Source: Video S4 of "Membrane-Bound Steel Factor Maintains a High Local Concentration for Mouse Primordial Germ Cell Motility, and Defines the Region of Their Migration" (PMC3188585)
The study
Primordial germ cells (PGCs) are the embryonic precursors of eggs and sperm. Steel factor is a signalling protein made by the cells around them, in a membrane-bound and a soluble form; its receptor, c-kit, is on the PGCs. The authors use Steel-dickie mutant mice (Steel d/d), which make only the soluble form, and film PGCs in cultured embryos with or without added soluble Steel factor.

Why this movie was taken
It is the untreated comparison for a mutant embryo given 200 ng/ml soluble Steel factor (Video S5). It shows an E7.5 Stella-GFP, Steel d/d embryo, cut in half sagittally and cultured at 37°C with no added Steel factor. PGCs carry Stella-GFP (green); the tissue appears in grey. The paper does not explain green signal elsewhere. Single panel, confocal time-lapse, 60 frames; the printed clock runs from 0 to 5.901 h, about 6 min per frame (the methods say 5 min). Scale bar 100 µm.

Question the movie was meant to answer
How do the PGCs behave over about 6 h in a mutant embryo without added Steel factor, in their movement, position and arrangement relative to each other?

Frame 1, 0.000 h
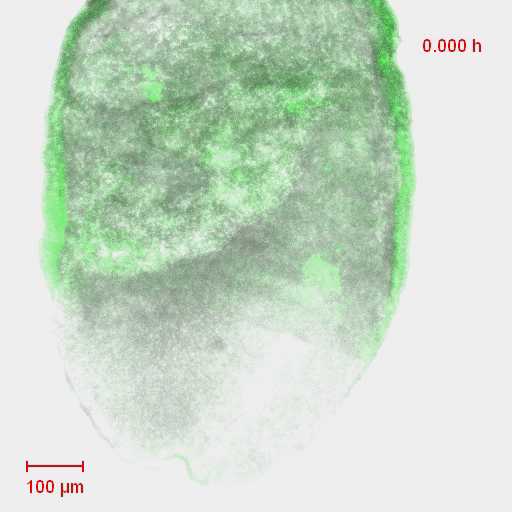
The germline is at its start here: in an E7.5 mouse embryo, PGCs normally form a small group in the posterior, at the base of the allantois, then disperse as individually motile cells into the endoderm that becomes hindgut. In other work, Steel factor from cells along the route signals through c-kit on the PGCs to support their survival (review PMC12409985) and migration. Steel d/d cells make only the soluble form, so these PGCs lack the local, membrane-held signal. With none added, the movie tests what the embryo's own soluble factor can sustain.

The halved embryo keeps its cup shape, with extraembryonic tissue toward the top and the embryonic part at the rounded tip. The best PGC candidate is a compact Stella-GFP patch, roughly 65 µm across, near the embryonic–extraembryonic boundary, with a tiny separate spot beside it. If so, this side is probably posterior and the PGCs are still clustered; bright transmitted light hides individual cells. A smaller patch sits higher, in extraembryonic tissue, and its identity is uncertain. The signal along the outer rim follows a continuous layer and fades toward the tip, where only a faint trace remains, which is unlike scattered PGCs; it is probably autofluorescence of the visceral endoderm. One frame cannot show whether any cell is moving.

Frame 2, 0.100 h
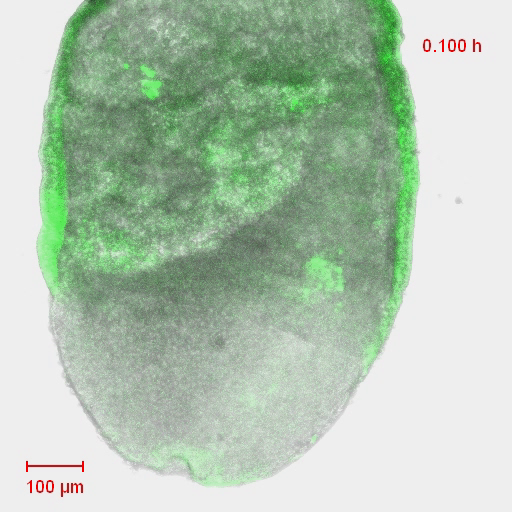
The PGCs have not visibly migrated in these six minutes. The Stella-GFP group keeps its place near the embryonic–extraembryonic boundary, and the tiny spot beside it keeps its spacing. The group's shift of about 5 µm toward the nearby rim accompanies a similar small outward displacement of the embryo's edges, so the tissue probably carried the cells passively as it settled. Transmitted light also dropped sharply, so the group's grainier look, with faint signal just below it, more likely reveals cells already there than the start of dispersal. PGC crawling would show as cells changing position relative to one another, and six minutes is short for that.

The rim signal remains strongest over the extraembryonic region, where visceral endoderm is normally rich in large apical vacuoles and lysosomes (PMC6629654), which fits autofluorescence. The faint signal at the distal tip is now clearer, perhaps in remaining visceral endoderm.

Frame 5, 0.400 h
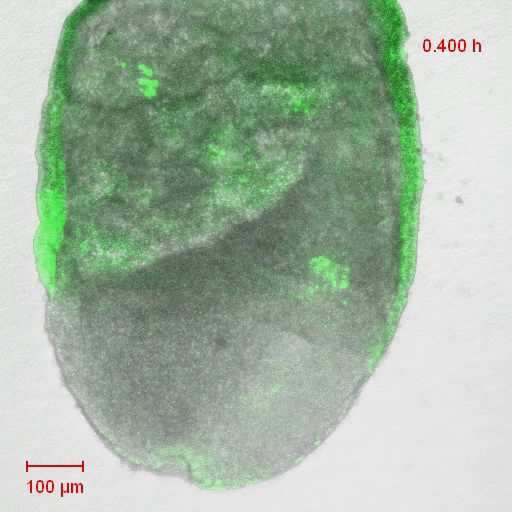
The PGCs are still grouped after 18 more minutes, with no clear outward migration. The Stella-GFP cluster moves about 5–10 µm toward the nearby rim, but that rim moves out by a similar amount and the opposite rim moves the other way. The halved embryo is therefore widening by roughly 2–3%, probably as the cut tissue relaxes and flattens, with growth perhaps contributing, and it carries the PGCs along.

The cluster now separates into several spots about 10 µm across, a plausible size for single PGCs. The group's overall span has hardly changed, and the faint spots just below it keep their relative positions, so the dimmer transmitted light, perhaps with sharper focus, has probably unmasked the cells rather than dispersal separating them. The tiny spot above it has become hard to see, perhaps because it left the focal plane. PGCs may still be jostling within the cluster, but these frames cannot establish that.

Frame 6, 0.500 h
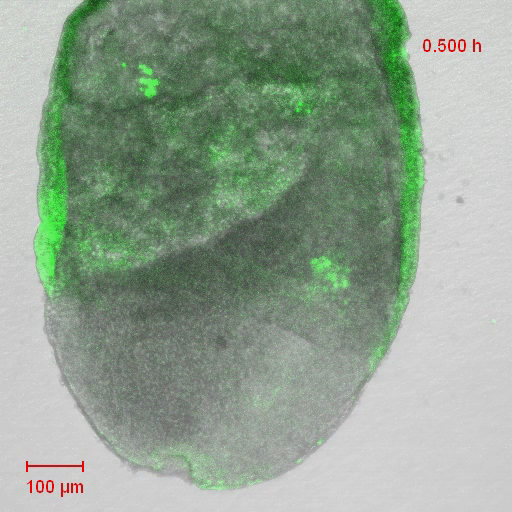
The PGCs stay grouped over these six minutes, and none visibly leaves the cluster. The Stella-GFP group keeps its place and its span of about 65 µm, with its upper and lower subgroups still adjacent. The spots between them look somewhat different, but at this resolution a small change in focus or signal could do that as easily as cells jostling. The faint signal just below the group has not spread outward. Even a cell crawling at tens of micrometres per hour would cover only a few micrometres in this time, so the lack of visible movement does not yet show that losing membrane-bound Steel factor has stopped the PGCs.

The embryo's edges shift by only a few micrometres at most, so the earlier widening has probably slowed. The small extraembryonic patch and its neighbouring spot keep almost the same outline and spacing, so nothing there looks motile, but this does not settle whether they are PGCs.

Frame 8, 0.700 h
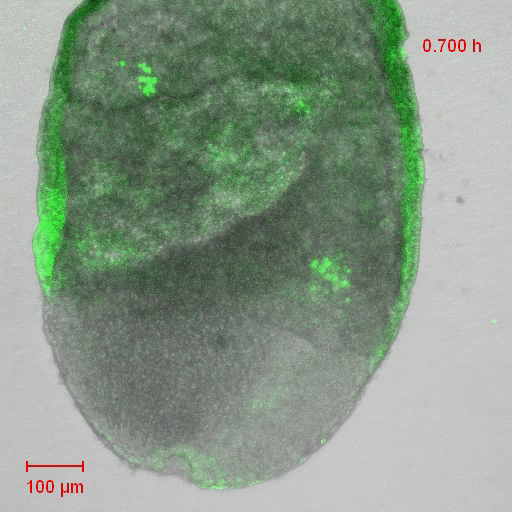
The PGCs remain grouped, and no cell visibly leaves over these 12 minutes. The Stella-GFP cluster keeps its place and its span of about 65 µm. Its upper part now looks like several spots rather than one solid patch, but the group has not spread, so sharper focus or changing signal explains this at least as well as cells loosening their contacts. A small spot about 20 µm distal to the group is clearer; it was already faintly present, so it is probably a separate PGC coming into focus rather than a new emigrant.

The opposite rim, with its bright endodermal bulge, moves outward by about 4 µm, and the small extraembryonic patch and its neighbouring spot shift the same way by a similar amount with little change in spacing. That part of the embryo is probably still relaxing or growing and carrying them passively. The PGC-side rim barely moves, so the cluster's stillness is not hidden by obvious tissue drift on that side.

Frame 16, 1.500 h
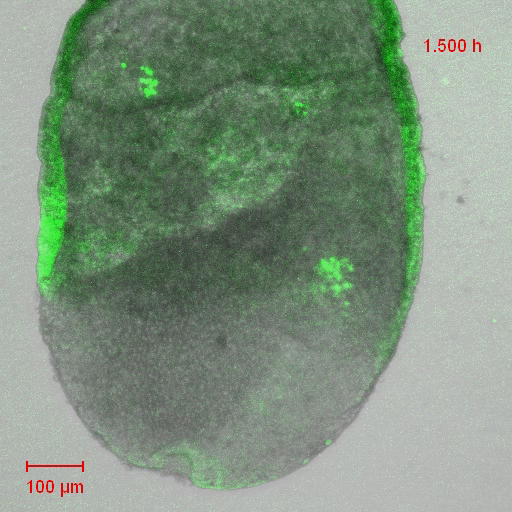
The PGCs still behave as a group, with at most small rearrangements and no clear emigration over these 48 minutes. The Stella-GFP cluster's centre shifts about 5–10 µm toward the nearby rim and barely distally; the rim and surrounding tissue also move by several micrometres, so shared tissue movement explains much of this. The spot just distal to the group slips about 5 µm distally. The cells' signal looks brighter and more separated into spots, and their pattern has changed, particularly on the rim side, which could be local jostling, cells entering focus or more reporter. A faint spot about 25 µm proximal to the group stands out here, close to where a barely detectable one lay at the start, so it is more likely a cell coming into view than an emigrant.

The tissue around them is remodelling more. The endodermal bulge opposite flattens inward by nearly 10 µm, reversing its earlier outward movement, while the embryonic wall just below it bows outward by about as much. The edge of the paler, textured central tissue also retreats as darker tissue replaces it, probably by folding or settling of the cut half. The extraembryonic patch keeps its arrangement, showing no migration.

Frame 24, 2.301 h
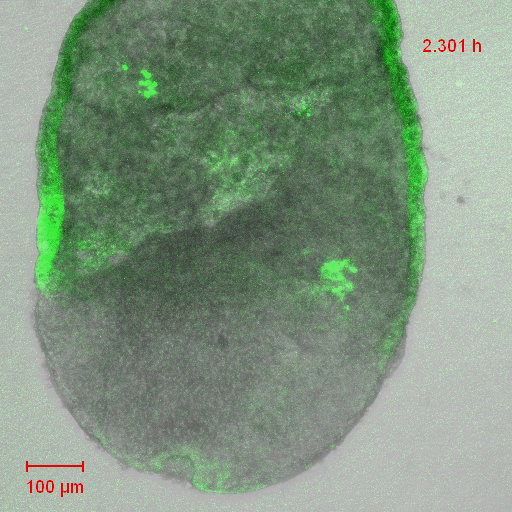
The PGCs stay together through another 48 minutes, moving slightly within the group while no cell visibly emigrates. The Stella-GFP cluster shifts about 5 µm toward the nearby rim, which moves out by a similar amount, and about 5 µm distally, and the spot just distal to it keeps pace distally, so expanding tissue probably carries them. Within the cluster, separate spots merge into a more continuous patch, and one cell-sized spot on the rim side stands apart and then lies closer to the rest. PGCs may be jostling or tightening contacts, but brighter signal could also blur their boundaries. The faint proximal spot persists at nearly constant spacing and shows no sign of migrating.

The opposite embryonic wall bows out by about 10–15 µm and the distal tip by about 5 µm, consistent with continued growth or flattening of the half-embryo. The posterior-side rim develops a small shoulder where its endodermal signal ends, while the extraembryonic patch keeps its arrangement.

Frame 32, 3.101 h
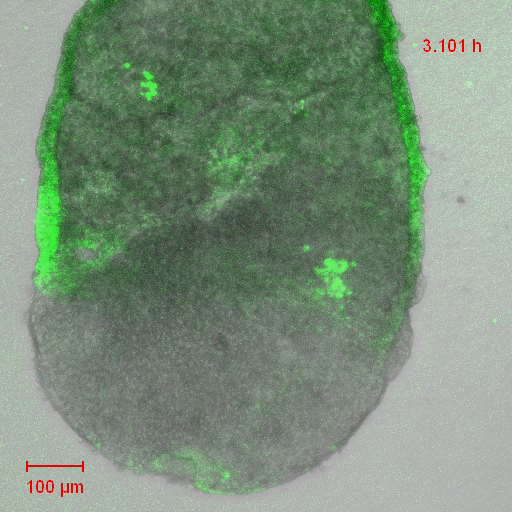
The PGCs remain one group, rearranging slightly within it, and no cell visibly leaves over these 48 minutes. The Stella-GFP cluster stays at about the same level but turns back from the nearby rim by about 7 µm, as the rim's endodermal layer and the surrounding tissue do, so this is probably passive. Its outline also changes: cells extend about 10 µm further on the side away from the rim, its lower half fills in, and a small rim-side spot sits about 10 µm more proximal relative to its neighbours. This suggests local jostling, though focus could contribute.

The faint proximal spot becomes gradually brighter and compact almost in place, so it is probably a separate PGC entering focus or gaining reporter signal, rather than one that has just crawled out. The distal spot fades, more likely through focus than migration, since no path is visible.

Below the cluster, the shoulder on the rim swells about 10 µm further out, and a second small bump appears beside the cluster. The swelling has a granular, cell-like texture and lies outside the autofluorescent endoderm, which does not lift with it, so tissue is probably pushing or spreading over the rim, perhaps from the cut edge. The opposite embryonic wall bows out by about 10–25 µm. The extraembryonic patch keeps its arrangement.

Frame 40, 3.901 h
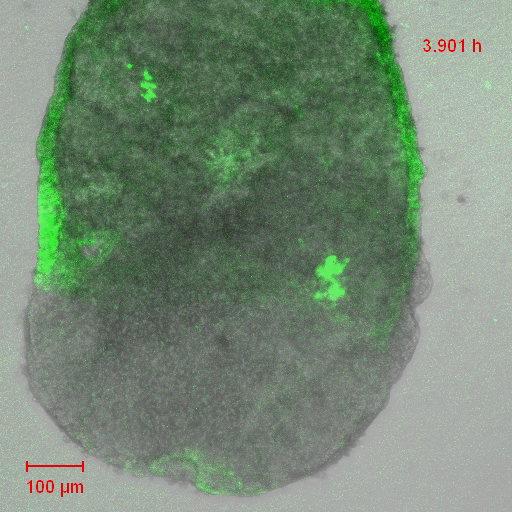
The PGCs are drawing into a tighter group, with no clear emigration over these 48 minutes. The Stella-GFP cluster's separate spots merge into two broad, connected lobes. The small rim-side spot moves 10–15 µm inward to touch the upper lobe, while another spot at the cluster's lower inner edge brightens and stays attached. This favours local rearrangement, and perhaps closer cell contacts, although brighter or defocused signal could blur cell boundaries. The group shifts only about 5 µm away from the nearby rim, whose endodermal layer retreats by about 5–15 µm, so the tissue may be carrying it.

The separate proximal spot drifts about 10 µm further proximally but dims almost to background. It therefore does not establish a migrating PGC; the cell may be leaving focus, losing reporter or dying. In central extraembryonic tissue, about 300 µm proximal to the cluster, a little knot of three or four small bright spots also fades almost completely. Those cells, of unknown identity, may be lost or may have left focus as the tissue closed over them.

Beside and below the cluster, the lobed swelling grows outward by roughly another 10 µm, still outside the retreating endodermal layer and granular like cells, so spreading or extruding tissue fits better than fluid. The PGCs do not follow it. The opposite embryonic wall bows out by 5–20 µm. The extraembryonic patch remains in place.

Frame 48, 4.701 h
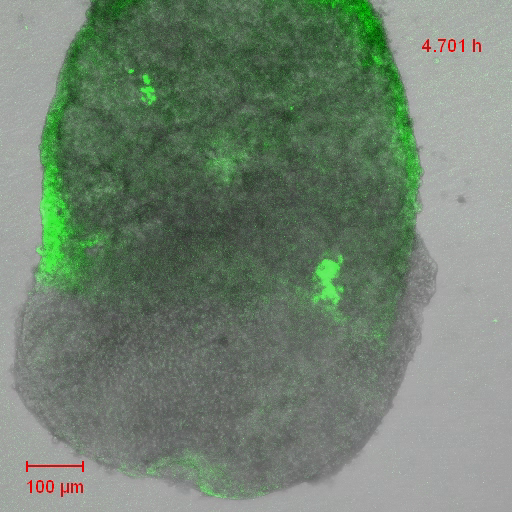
The PGCs remain one group, reshaping in place with no visible emigration over these 48 minutes. The Stella-GFP cells of the upper lobe round up into a more solid mass, while the lower lobe breaks into smaller spots that trail about 10 µm further distally but stay attached. A small spot is drawn into the rim side of the upper lobe and then projects from its proximal corner again, probably the same rim-side cell creeping along the group's edge. This fits local jostling, though focus could also alter the outline. The cluster's shift of about 5 µm distally resembles that of the extraembryonic patch, and its similar shift away from the rim matches the retreating endodermal layer, so both are probably passive. The separate proximal spot is now lost in background, with no visible path away. A faint streak from below the cluster toward the rim was already present and diffuse, so it is probably tissue signal rather than a file of migrating PGCs.

The embryo changes more than its germline: opposite the cluster, the embryonic wall bows out by about 20 µm while the endoderm above it moves inward, sharpening the notch at their boundary. The small ring-shaped gap there narrows, probably as tissue folds. The posterior-side swelling grows roughly another 10 µm without drawing the PGCs after it. The extraembryonic patch keeps its place, while its neighbouring spot comes about 5 µm closer.

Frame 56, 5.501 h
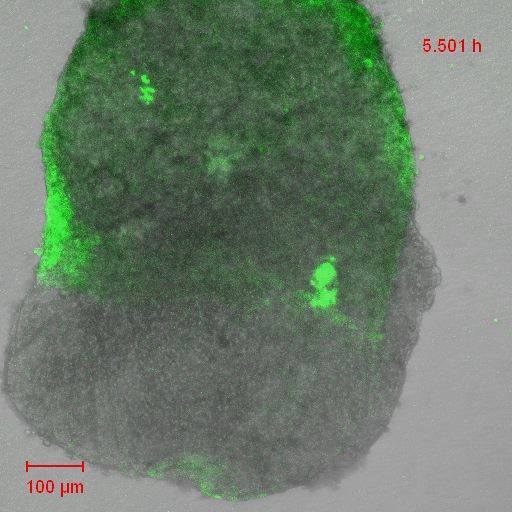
The PGCs fill in their lower lobe as the group lengthens into a column, and none visibly emigrates over these 48 minutes. The separate Stella-GFP spots there gradually merge into a solid mass, reversing the earlier loosening, so that change was not the start of dispersal. The group reaches about 85 µm long and 45 µm wide. A small proximal spot moves about 7 µm across the top of the upper lobe relative to its neighbours and can be followed from frame to frame, so a PGC is probably creeping along the cluster's edge without leaving it. The whole group shifts 5–8 µm away from the nearby rim and 7–10 µm distally; the endodermal layer at that rim retreats by 15–20 µm and tissue just below the group moves distally by about 5 µm, so tissue movement probably carries much of it.

The faint streak below becomes a sharper line toward the rim, but no discrete cell-sized spot advances along it, favouring a tissue boundary over migrating PGCs. The opposite embryonic wall bows out another 20 µm or so, while the granular posterior-side swelling spreads proximally, outside the endodermal layer. The extraembryonic patch barely moves, but its neighbouring spot comes about 5 µm closer.

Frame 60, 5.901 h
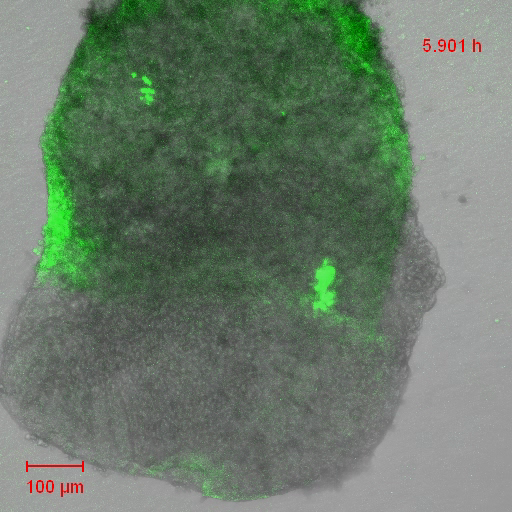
The PGCs end the six hours still in one connected group, with no cell visibly emigrating. Over these 24 minutes the Stella-GFP cluster narrows from roughly 45 to 40 µm, as the small proximal spot settles onto the top of the upper lobe, having moved about 10 µm further inward, and the lower lobe's inner edge draws in. Cells probably shift locally and stay in contact, though focus could contribute. The group is now almost 90 µm long, against about 65 µm at the start, a narrower, longer column.

The opposite embryonic wall bows out by about another 10 µm, reaching the edge of view, and the posterior-side swelling grows by several, while the endodermal layer beside the PGCs retreats inward by about another 10 µm. The cluster barely moves. The embryo is therefore still remodelling as its PGCs stay together. This fits soluble Steel factor at the embryo's own level being too little for dispersal without the membrane-bound form. Another untreated mutant embryo of the study (Video S3) also keeps a single cluster, whereas the mutant given soluble factor (Video S5) shows separate PGCs around its cluster, which supports that reading without proving it. The extraembryonic patch stays put while its neighbouring spot comes about 4 µm closer; their identity remains unknown.

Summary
In mouse embryos, PGCs normally leave the base of the allantois for the endoderm that forms hindgut; in other work, Steel factor acting through c-kit supports their survival and motility. In this mutant, which makes only the soluble form, the PGCs stayed as one group for 5.9 h. By 0.5 h, the Stella-GFP cluster resolved into cell-sized spots across about 65 µm. The spots merged into a more continuous patch by 2.3 h and two connected lobes by 3.9 h. The lower lobe loosened around 4.7 h and filled in again by 5.5 h. At 5.9 h the group was a column about 40 by 85–90 µm. Cells shifted locally while remaining in contact: one spot, probably a single PGC, travelled about 35 µm across the proximal edge relative to the group between 3.3 and 5.9 h, without leaving it. The group moved about 25 µm toward the nearby rim by 2.3 h and back again, with the tissue, and its centre ended about 25–30 µm further distally. Meanwhile, the opposite embryonic wall bowed out by 100 µm or more, and a granular swelling grew on the PGC side from about 2.3 h, outside an endodermal layer that retreated inward by about 50 µm. The embryo therefore remodelled extensively without its PGCs dispersing.

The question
The PGCs remained clustered, with small rearrangements and no visible directed emigration. The frames at 0.500, 2.301, 3.901 and 5.901 h show this: the group stays near the embryonic–extraembryonic boundary, moves slightly toward the nearby rim and back, then narrows and lengthens. The movie answers partly. Group position and cohesion are clear, but most individual speeds and contacts are not, because neighbouring signals merge and focus varies. Faint outlying spots appeared and faded, so loss or movement of single cells cannot be excluded. The study's companion movies point the same way. Another untreated mutant (S3) also keeps one cluster; a wild-type embryo (S1) has many separate PGCs, some at the outer endoderm; and the treated mutant (S5) starts with a few separate spots and ends with many more around a persisting cluster. This fits too little Steel factor signalling for dispersal, but these are single embryos that differ at the start, so the comparison supports the cause without proving it.

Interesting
1. The PGC group becomes a narrow column between 3.9 and 5.9 h, while a cell creeps along its edge at roughly 10–15 µm per hour. The PGCs may therefore be able to move but be held by mutual adhesion, or surrounding tissue may squeeze them as the endoderm closes in. The shape change is fairly certain; its cause is not, and the moving spot briefly merges with the group, so its identity is probable rather than certain. Tracking nuclei in three dimensions with a membrane marker, with and without E-cadherin blockade, could distinguish these.

2. A small bright group persists in extraembryonic tissue, far from the main cluster. It could be misplaced PGCs or other fluorescent cells. Its neighbouring spot comes about 15 µm closer from 3.9 h, which local tissue narrowing could explain. A second knot of three or four spots, in central extraembryonic tissue, fades almost completely between about 3.3 and 4.1 h, by loss of cells or of focus. Staining for Blimp1, AP2γ and GFP, alongside non-transgenic siblings, would test identity, and deeper optical sections would show whether the fading cells survive.

3. The embryonic half bulges as the upper extraembryonic part narrows, and tissue swells over the PGC side. The swelling lies outside the autofluorescent endoderm and looks cellular throughout, so fluid lifting the endoderm is unlikely; extrusion or outgrowth after the cut is a better guess. A similar pale fringe grows around the treated embryo (S5), so it does not depend on lacking added Steel factor. The bulging wall opposite may be relaxing cut tissue or, if that side is anterior, partly growth of the neural plate. The remodelling might disturb the PGCs' route. Endoderm labelling and comparison with intact embryos would help.

